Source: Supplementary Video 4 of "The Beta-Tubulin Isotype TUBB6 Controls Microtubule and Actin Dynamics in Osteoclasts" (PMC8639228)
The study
The authors use CRISPR/Cas9 to knock out Tubb6, a beta-tubulin isotype gene, in mouse RAW264.7 cells, differentiate these into osteoclasts (giant multinucleated bone-resorbing cells) with RANKL, and compare their microtubules and actin with those of wild-type osteoclasts.

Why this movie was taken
It is the Tubb6 knockout half of a pair; Video 3 is the wild-type control. The genotype is taken from the video number, as it is not printed in the frames. The osteoclasts sit on glass and express LifeAct-mCherry, which labels F-actin, shown as white on black in a single panel. In osteoclasts, actin-rich adhesive structures called podosomes can be arranged as a belt at the cell periphery. Live spinning disk confocal imaging at 37°C, 40x objective, two images per minute; the printed clock is min:sec and runs from 00:00 to 06:30 (14 frames). The frame is stated to be 90.5 µm, presumably its width; there is no scale bar.

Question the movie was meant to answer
How does the position and shape of the actin signal in a Tubb6 knockout osteoclast behave over several minutes?

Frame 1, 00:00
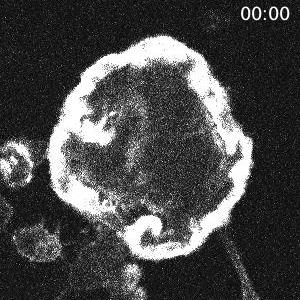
An osteoclast, a giant cell made by fusion of macrophage-like precursors, grips its substrate through podosomes: short-lived adhesions with an Arp2/3-nucleated actin core, surrounded by a looser actin cloud and integrins. In mature osteoclasts on glass, podosomes gather into a belt at the cell edge, related to the sealing zone that encloses the resorption site on bone. Single podosomes last about 1 to 5 minutes, so the belt persists by continual replacement, and in other work depolymerizing microtubules makes the belt collapse (PMC3457939). Removing Tubb6, one of the beta-tubulin isotypes, tests whether microtubule composition affects that upkeep.

At the start, this knockout cell, about 60 µm across, can still build a peripheral belt: LifeAct-mCherry marks dense F-actin around more than 90% of its margin and little in the interior. The belt is irregular, though. Its width varies, it is interrupted at the lower-left margin, where only fainter actin follows roughly 12 µm of the edge, and beside that gap the actin curls inward as a hook; on the left flank a branched mass extends into the cell. These may be podosome groups leaving the belt or newly assembling ones; one frame cannot tell. Signal saturation hides individual podosomes and may exaggerate belt width. Dimmer neighbouring cells are probably smaller or express less reporter.

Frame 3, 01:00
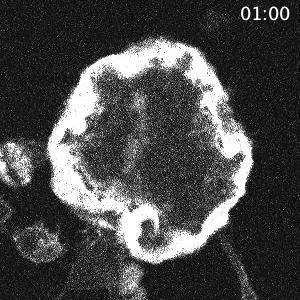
The knockout osteoclast is rebuilding its podosome belt piece by piece, losing F-actin at some sites and adding it at others within one minute. On the left flank, the branched mass thins and breaks up by 00:30, and by 01:00 only a stub remains on the belt. That favours a podosome group disassembling over a new one forming, although some of its actin may have been drawn back to the margin.

Meanwhile the lower-left belt thickens and F-actin bridges the near-break to the hook, probably through new podosome assembly. The bridge lies inside a fainter strip of actin, so the belt closes slightly inward of the cell edge. At the top and upper right, F-actin also weakens at the outer rim while a dense band remains inside it. The cell outline barely changes, so the belt seems to be drifting off a fairly stationary edge locally, rather than the cell retracting. Weakened microtubule guidance could explain this, but microtubules are not imaged and normal turnover also reshapes belts.

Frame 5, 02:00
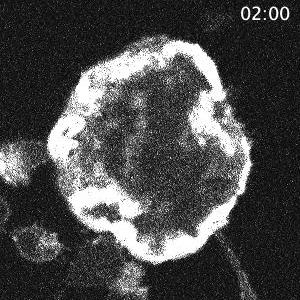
The knockout osteoclast is now losing belt continuity: it dismantles some peripheral stretches while building podosome-rich actin both at its edge and inside it. On the left flank, dense F-actin fades to a diffuse haze through 01:30 and 02:00, leaving separate patches. The cell margin there moves little, so the adhesive actin is being lost much faster than the cell retracts.

At the lower left, the faint outer strip becomes a dense belt while the inner band persists, enclosing an actin-poor pocket; the hook disappears, leaving a clump on that band. The inward closure noted earlier was therefore not the final belt position, and this cell can still assemble actin at its edge.

On the right, a faint inner patch at 01:30 becomes a dense band by 02:00 as neighbouring outer actin weakens, several micrometres from the margin. Assembly inside paired with disassembly outside probably explains this better than sliding of intact podosomes. Poor microtubule-dependent coordination is a plausible cause, but only the wild-type comparison can test it.

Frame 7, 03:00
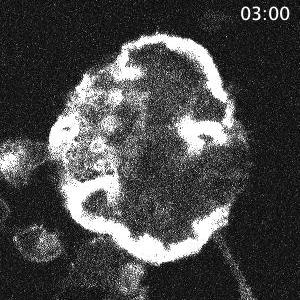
The knockout osteoclast can still assemble a peripheral belt, but it does not keep one everywhere at once. Along the right margin, dense F-actin breaks open over about 13 µm by 02:30, and the gap widens to nearly 30 µm by 03:00. Faint cytoplasmic signal still reaches to within 1 to 2 µm of the old edge, so podosome actin is being dismantled with little retraction.

At the top, the opposite happens: a thin arc appears at the outer rim by 02:30 and thickens by 03:00, while much of the inner upper-left band dissolves. Belt drift off the edge, suggested earlier, was therefore temporary here.

The belt's free ends now turn inward. The right inner patch spreads, then condenses into a partial loop, and the lower-left pocket opens as its inner clump disappears. On the left flank, small actin patches, one ring-like, emerge from the haze, probably new podosome clusters. New podosomes probably form beside existing ones without being confined to the edge, consistent with weakened microtubule guidance but not proof of it.

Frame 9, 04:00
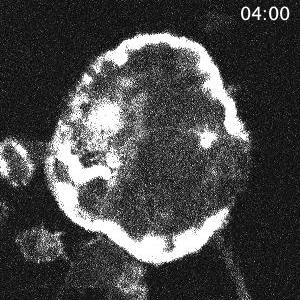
The knockout osteoclast is returning podosome actin to parts of its edge while assembling it far inside as well. On the right, the inward loop shrinks by 03:30 to an isolated patch at 04:00, as the upper-right belt thickens and extends down the margin. Its inward turn was therefore temporary, although about 20 µm of margin below remains without a belt. At the upper left, the inner spur dissolves and small actin patches line the edge, probably starting to rebuild the belt.

On the left flank, dense actin first withdraws from the edge: by 03:30 a new diagonal band links the left-edge patch to the arm above the lower-left pocket, leaving a faint strip of cell outside it. That strip creeps outward by only about 1 µm by 03:30 and 2 µm by 04:00, roughly regaining ground lost while the belt dissolved, and a thin F-actin rim marks it by 04:00, with an actin-poor pocket behind it. Rim actin therefore appears as this edge recovers, rather than after a large protrusion.

Of the small interior patches, some enlarge by 03:30; by 04:00 one diffuse patch about 10 µm across dominates. Rapid local assembly or merging of clusters could produce it, so peripheral confinement remains incomplete.

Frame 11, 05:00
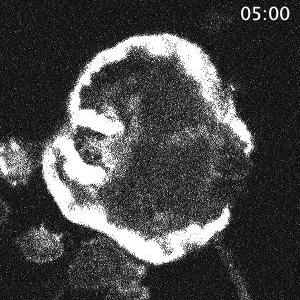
The knockout osteoclast completes its belt at the upper left, but beside a gap it turns the belt's ends inward instead of joining them. The small actin patches lining the upper-left edge grow together into a continuous belt by 05:00, supporting the earlier reading that they were rebuilding it. The large diffuse interior patch joins this belt by 04:30, then condenses into a sharp spur about 15 µm long, so it was not a lasting isolated cluster. Podosomes probably crowd together along the spur as those around it disassemble.

Between the spur and the older inner band, the cell edge becomes notched and lacks dense actin. Below the notch, the thin rim on the recent protrusion matures into a thick belt, while the inner band persists.

On the right, the isolated patch is gone by 04:30. The upper-right belt broadens inward, then its outer side dims by 05:00, repeating the earlier drift off the edge; farther down, it extends only slightly into the remaining gap. Local assembly thus works, but its placement remains inconsistent.

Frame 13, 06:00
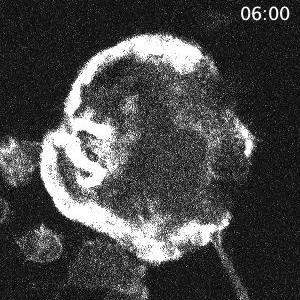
The knockout osteoclast now takes apart the upper-right belt it had recently rebuilt: most of the stretch goes within 30 seconds, and by 06:00 the gap is about 17 µm long. Faint cytoplasmic signal still reaches the old edge, so adhesion loss again outpaces retraction. The outer dimming at 05:00 was therefore the start of disassembly rather than drift inward. Only a thinning sliver remains on the right margin, between two gaps, while the top belt fills in and thickens.

On the left, the outer belt joins the inner band beside the notch, making a fold. The band's solid tip hollows into a small ring by 06:00, probably because podosomes disassemble at its centre while persisting or forming around it. The spur thins and shortens slightly.

Along the bottom, the belt becomes less dense and diffuse actin spreads inward, perhaps the beginning of another rearrangement. Over 40% of the margin has now lacked dense F-actin at one time or another, without the pattern settling.

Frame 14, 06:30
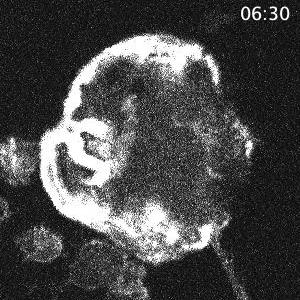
The knockout osteoclast ends the movie still relocating its adhesive actin. Along the bottom, the inward haze noted at 06:00 was indeed the start of a rearrangement: within 30 seconds the belt there fades to diffuse, patchy F-actin, while dense patches form roughly 7 to 15 µm inside the margin. The edge barely moves, so local podosome assembly inside, paired with disassembly outside, explains this better than retraction. Just to the right, the reverse occurs: the inner band is lost while a thin dense strip assembles at the edge.

A thin arc 8 to 10 µm long now marks the upper-right margin, so part of the recently lost belt is being rebuilt, while the right sliver shrinks to a spot. On the left, the base of the spur meets the fold at the notch, so the two belt ends that had turned inward are now joined by F-actin. The small ring opens into a hook, so it was transient.

Over 6.5 minutes, this cell repeatedly builds belt segments but never holds a continuous peripheral belt. Impaired microtubule guidance is plausible; attributing it to Tubb6 loss requires the wild-type comparison.

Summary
Osteoclasts grip their substrate with podosomes, short-lived F-actin adhesions. A peripheral belt persists only if lost podosomes are replaced at the edge. In other work, belts collapse when microtubules are depolymerized (PMC3457939); microtubules are not imaged here.

This knockout osteoclast starts with an irregular belt around more than 90% of its margin (00:00). By 02:00 it has broken up on the left flank and formed a dense inner band on the right. A gap opens in the right-margin belt by 02:30 and reaches nearly 30 µm by 03:00; roughly 15 to 25 µm then stays bare. Elsewhere it rebuilds: the top rim by 03:00, the upper right by 04:00 and the upper left by 05:00, while an inward spur forms beside a notch. Most of the upper-right belt is lost again by 05:30, with only a short arc back by 06:30, when the bottom belt has also given way to inner patches.

Belt actin thus usually changes faster than the cell outline, pointing to local podosome assembly and disassembly more than retraction, although single podosomes are not resolved.

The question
In this cell, the actin signal is unstable in both position and shape. Segments vanish, reappear, thicken or fold inward within 30 to 60 seconds, and patches, spurs, loops and rings form inside the margin. Dense F-actin lines about 94% of the margin at the start and about 82% at the end, nearly half the margin lacks it at some time, and 30 to 49% of it lies more than 6 µm inside. Frames 00:00, 02:00, 04:00, 05:00 and 06:30 show this best.

The paired wild-type cell (Video 3), measured the same way, keeps dense F-actin along 95 to 97% of its margin in every frame; only about 5% is ever bare and 9 to 17% lies deeper than 6 µm. Its belt also widens, thins and reshapes locally, so turnover itself is normal; what differs is keeping the belt continuous and at the edge. This fits a role for Tubb6 in belt upkeep but is one cell of each genotype, with different shapes and saturated signal. Several cells per genotype and rescue by Tubb6 re-expression are needed, and the microtubule mechanism is not shown.

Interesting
First, belt loss is often uncoupled from retraction: the bare part of the right margin retreats only about 1 to 3 µm over four minutes. Other adhesions, membrane tension or slow relaxation could hold it. I am fairly sure of the uncoupling, unsure of the cause. Imaging integrins, vinculin and membrane together would test it.

Second, the left flank retreats by 1 to 2 µm as its belt dissolves, then creeps out about 3 µm between 02:30 and 05:00 while a new outer rim matures outside an inner band formed by 03:30. Edge recovery may create sites for a new belt faster than the inner one is dismantled. The sequence was seen once. Membrane and Arp2/3 imaging, with acute Arp2/3 inhibition, could test it.

Third, by the end the left side carries two bands, joined to the spur at the notch, while much of the right is bare. The area of dense F-actin falls only about 10% over the movie, as expected if actin is mostly relocated. The cell may be polarizing, or its podosomes may compete for limited actin or regulators. This is speculative; local drift is equally possible, and saturation hides true amounts. Longer unsaturated recordings could show whether total F-actin stays constant, and photoactivated actin could test transfer between sides.

